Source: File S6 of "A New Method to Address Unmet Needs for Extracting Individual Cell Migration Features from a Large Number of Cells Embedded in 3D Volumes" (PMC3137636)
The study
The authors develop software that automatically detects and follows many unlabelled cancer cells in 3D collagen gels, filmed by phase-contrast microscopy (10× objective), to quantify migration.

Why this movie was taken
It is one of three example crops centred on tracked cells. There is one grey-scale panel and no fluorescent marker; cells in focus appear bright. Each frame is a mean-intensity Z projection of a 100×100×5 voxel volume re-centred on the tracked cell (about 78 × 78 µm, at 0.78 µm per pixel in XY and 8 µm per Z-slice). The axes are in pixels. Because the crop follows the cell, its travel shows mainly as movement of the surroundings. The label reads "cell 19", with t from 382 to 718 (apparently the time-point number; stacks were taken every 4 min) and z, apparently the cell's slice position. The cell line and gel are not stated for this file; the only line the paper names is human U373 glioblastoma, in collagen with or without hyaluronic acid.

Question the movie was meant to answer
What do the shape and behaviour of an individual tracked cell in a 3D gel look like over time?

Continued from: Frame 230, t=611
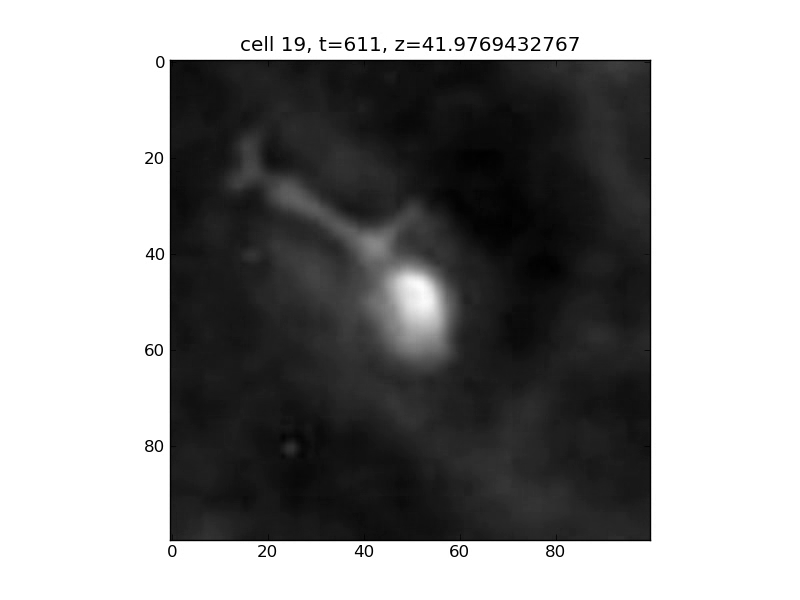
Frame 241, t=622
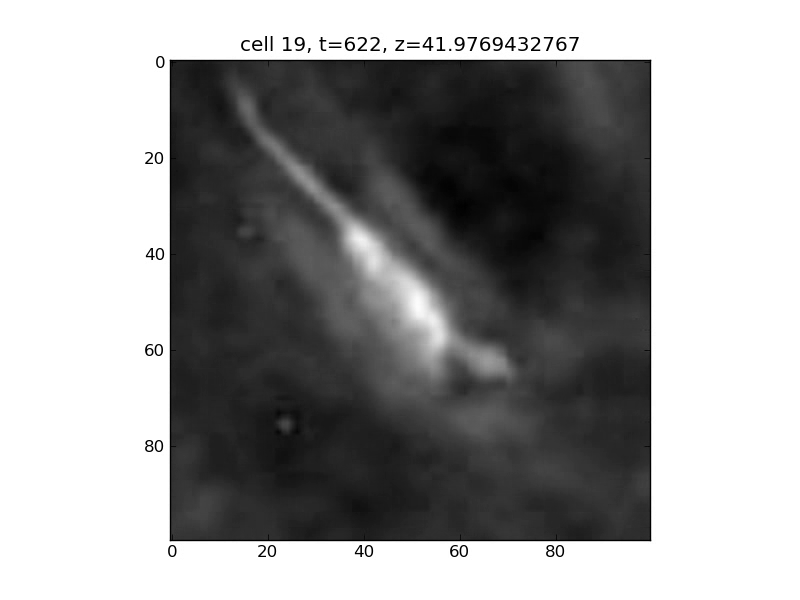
Cell 19 pauses and rebuilds itself into a two-ended spindle, so the commitment I described at t=611 was only temporary. Two background specks wander by no more than about 4 µm until t=620, so the body hardly travels. Meanwhile the short side branch disappears by t=613 at the same slice position, and the front process lengthens by at least 10 µm. It bends close to its earlier fork until t=618, then straightens, as if one arm had been kept and pulled taut.

A swelling at the process base stays nearly fixed in the gel while it brightens, then joins the body by t=622, probably as cytoplasm moves into an anchored front. A rear process is clear at t=620, and its tip gains roughly 10 µm and thickens in the next 8 min. The body is now about 30 µm long, and the specks' 5 µm shift at the last step fits growth toward the rear. Probably both ends grip collagen and pull against each other; a tail or a new front remains possible.

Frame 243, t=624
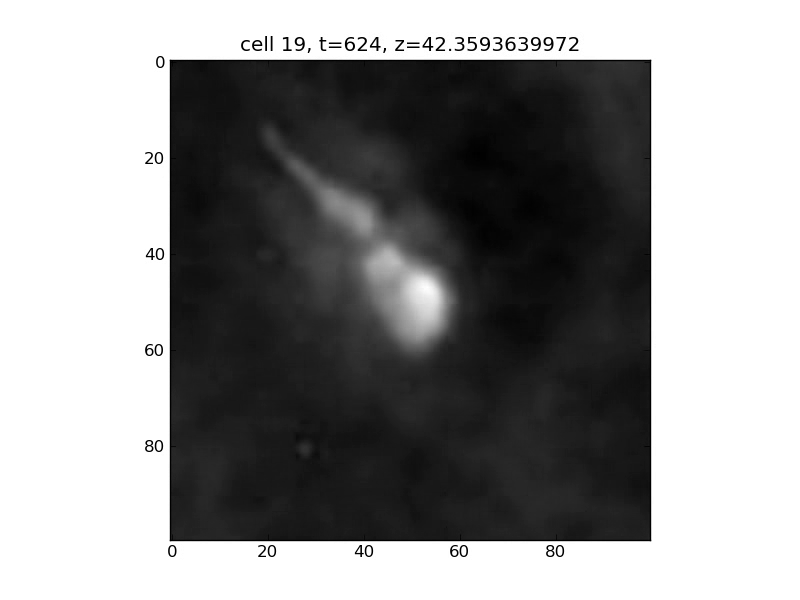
Cell 19 breaks its two-ended stalemate by releasing the rear, so the rear process I left open at t=622 now looks more like a temporary tail than a new front. In 8 min the spindle shortens from about 30 µm to a rounded body about 20 µm long. The rear process is shorter at t=623 and gone by t=624. The slice is almost the same as at t=622, which favours retraction over defocus.

Measured against the two specks, the rear edge of the body recoils roughly 10 µm toward the front, almost all in the last 4 min, while the bright centre gains only about 5 µm net. The cell therefore mostly shortens from behind. Probably the rear collagen grip failed and actomyosin tension pulled that end in.

A bump on the body now sits close to where the front swelling was in the gel, and another swelling lies ahead beyond a narrow neck. Cytoplasm may be moving into the front process, or the cell may be squeezing through a pore. The front process also looks dimmer and shorter, but its tip could be out of focus.

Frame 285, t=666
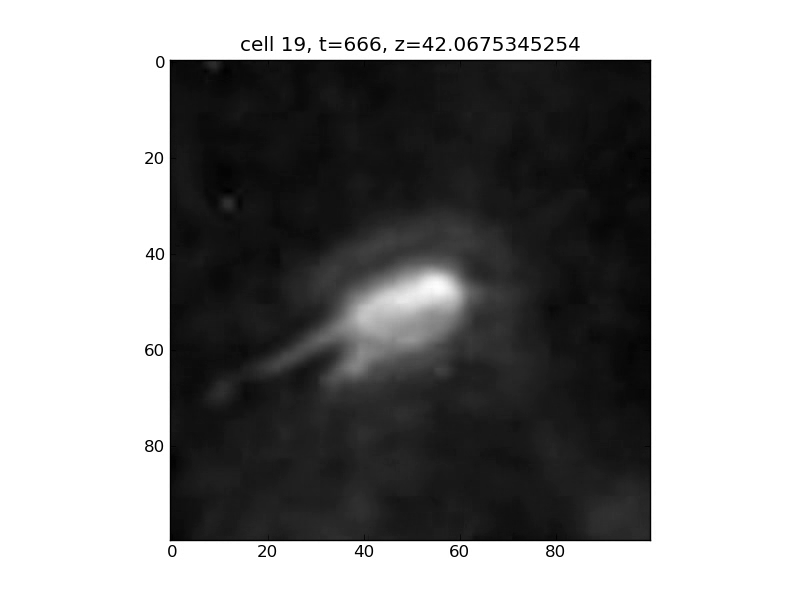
Cell 19 now turns a rear release into sustained travel, then steers through a turn of about 75°. By t=631 the body has advanced roughly 10 µm against a speck, while the swelling ahead shifts far less. By t=638 both have merged into a spindle nearly 30 µm long. This supports cytoplasm filling an anchored front, although passage through a pore is not excluded.

That front is then abandoned. Its long process is lost in one 4-min step at t=639 without refocusing, a short hooked remnant is withdrawn by t=644, and at t=645 the body is compact with a short forked front on one flank. A process points to the new side by t=648, and its base broadens into a taper by t=659. A neighbouring speck shows about 25 µm of travel from t=638 to 666 (roughly 0.2 µm/min), bending toward the new process and steadier than earlier bursts.

The new process is not a constant tether. Its tip falls back by about 10 µm at t=661, regrows by t=666, and the body still gains about 9 µm, so probably actomyosin pulls during successive grips on collagen. Brief side protrusions appear at t=649–653 and at t=661–664 and are withdrawn within about 20 min. A short second prong at t=666 may be another search arm.

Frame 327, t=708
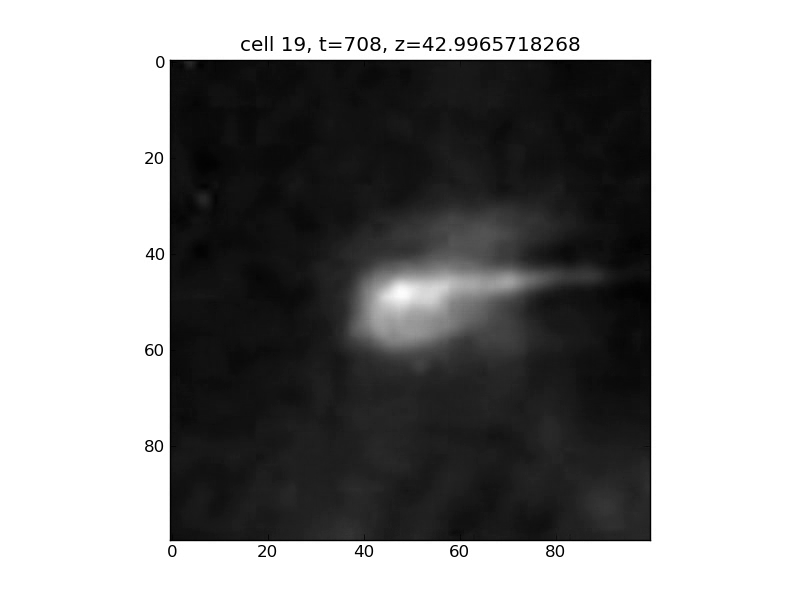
Cell 19 gives up the direction it had reached at t=666, searches again, then reverses polarity, so that spell of travel was also temporary. By t=673 the long process is replaced by a forked one from near the short second prong, supporting my search-arm reading. It stretches to its longest at t=675, while a stub briefly shows at the opposite end, and collapses at t=676. By t=680 a beaded, forked process points closer to the old front. Two background specks shift together by only about 5 µm over these 56 min, so these fronts yield little advance.

By t=684 a thin process has emerged from the opposite end, while the old front is a stub. The isolated blob at t=687 is probably the tip of a further short-lived process on the old side, since by t=688 a thin arm connects that place to the body; it is gone at t=689, though the focus also changes by one slice.

The new process shortens by t=694, then regrows out of the crop by t=701 at an unchanged slice position, and its base thickens by t=708. The specks now show about 8 µm of travel toward it (0.14 µm/min from t=694). A beaded strand shows at the other end until t=707 and is gone a frame later without refocusing, as a released tail would be. Probably the new front's collagen grip held, letting actomyosin draw the body and cytoplasm forward while the old front became the rear.

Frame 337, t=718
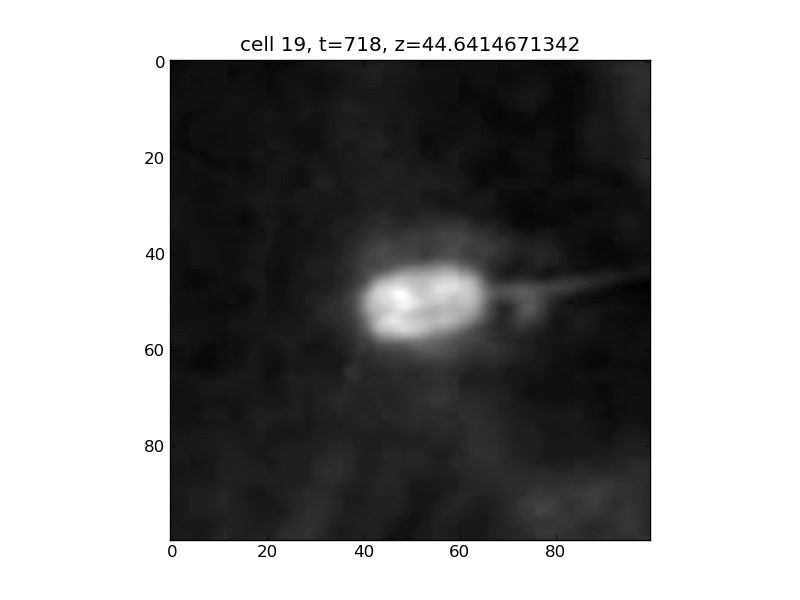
Cell 19 sustains the reversal seen at t=708, bringing up its rear while its front holds. Two background specks shift together until one leaves the crop by t=715. The other shows about 11 µm of travel toward the new process over 40 min (0.27 µm/min), fastest near the end.

Against that speck, the body's front edge stays nearly fixed from t=710 to 716 while the rear edge gains about 6 µm. The front edge then moves forward too, and the body shortens from about 27 to 20 µm. Probably actomyosin contraction pulls the nucleus and cytoplasm up to a process held by collagen adhesions. A short rear point, drawn out at t=713, is gone by t=715, perhaps released, but a slice change of about 1.6 could hide it.

By t=718 a small side branch or bleb appears at the process base without refocusing. Across the movie the cell alternates searching with short advances, and the last frame leaves it polarised, not settled.

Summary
Cell 19 behaves like a mesenchymal migrating cell in collagen. It extends thin processes, then shortens its body toward those that appear to hold. Probably actin pushes these processes out, integrins grip fibres and actomyosin pulls, but no molecule is visible here.

Through t=382–431, the tracked object is a two-lobed complex that closes up and lengthens, reverses (about t=403–415), joins into one spindle (t=424), then pulls apart, leaving a thin strand (t=431). The body that remains has about half the complex's thick area, so two neighbouring cells are the better reading. It then advances in bursts along one process, including a tail loss and surge at t=469–471.

From about t=472, and especially from t=512 to 600, it mostly searches. Fronts are built over roughly 10–40 min and often collapse within one or two 4-min steps (t=527, 568, 587). Where landmarks remain, net travel is small. It migrates by t=611, stalls as a two-ended spindle (t=622), releases its rear (t=624), then travels and turns about 75° (t=638–666). After another search it reverses polarity (t=684–708) and is still polarised at t=718. No division was seen.

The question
The movie answers partly. The cell alternates between a compact oval about 15–20 µm long (t=512, 527, 718), a spindle with one long process (t=470) and a two-ended spindle (t=526, 622). It shows brief bursts of about 3 µm/min, long pauses, branching, steering and polarity reversal (t=415, 516, 708), so shape and movement are episodic rather than steady.

The early track probably includes two cells. Re-centring means travel must be inferred from a few specks, some of which leave the crop, and thin processes can leave the five-slice volume. One cell cannot show what is typical.

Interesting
1. The body repeatedly closes on swellings or tips that stay nearly fixed in the gel (t=455–460, 576–580, 611–622), yet other fronts collapse in minutes. The fixed sites may be adhesions that outlast the rest; in a model of 3D migration, strong protrusions displace the body while weak ones retract as their adhesions rupture (PMC6980736). Moderate confidence. Test: image labelled paxillin, nucleus and collagen fibres together, and cut processes with a laser to measure tension.

2. Polarity often reverses rather than the cell always turning (t=403–415, 510–516, 684–708). Fibre alignment, or a track left by the cell, could favour the old axis. The later reversals are fairly secure, the first less so because two cells are probably present; the cause is a guess. Test: fibre reflection imaging, with aligned versus random gels and protease inhibition.

3. The slice position rises from 37.9 to 44.6, about 54 µm over 22 h, but not steadily: it dips near t=549 and over half of the rise comes after t=570. Cells 5 and 91 in the companion crops also rise by about three to four slices over t=570–718, so if they share this stack, gel or stage drift is likelier than migration through depth for that part. Test: track embedded beads, and repeat with the gel inverted.

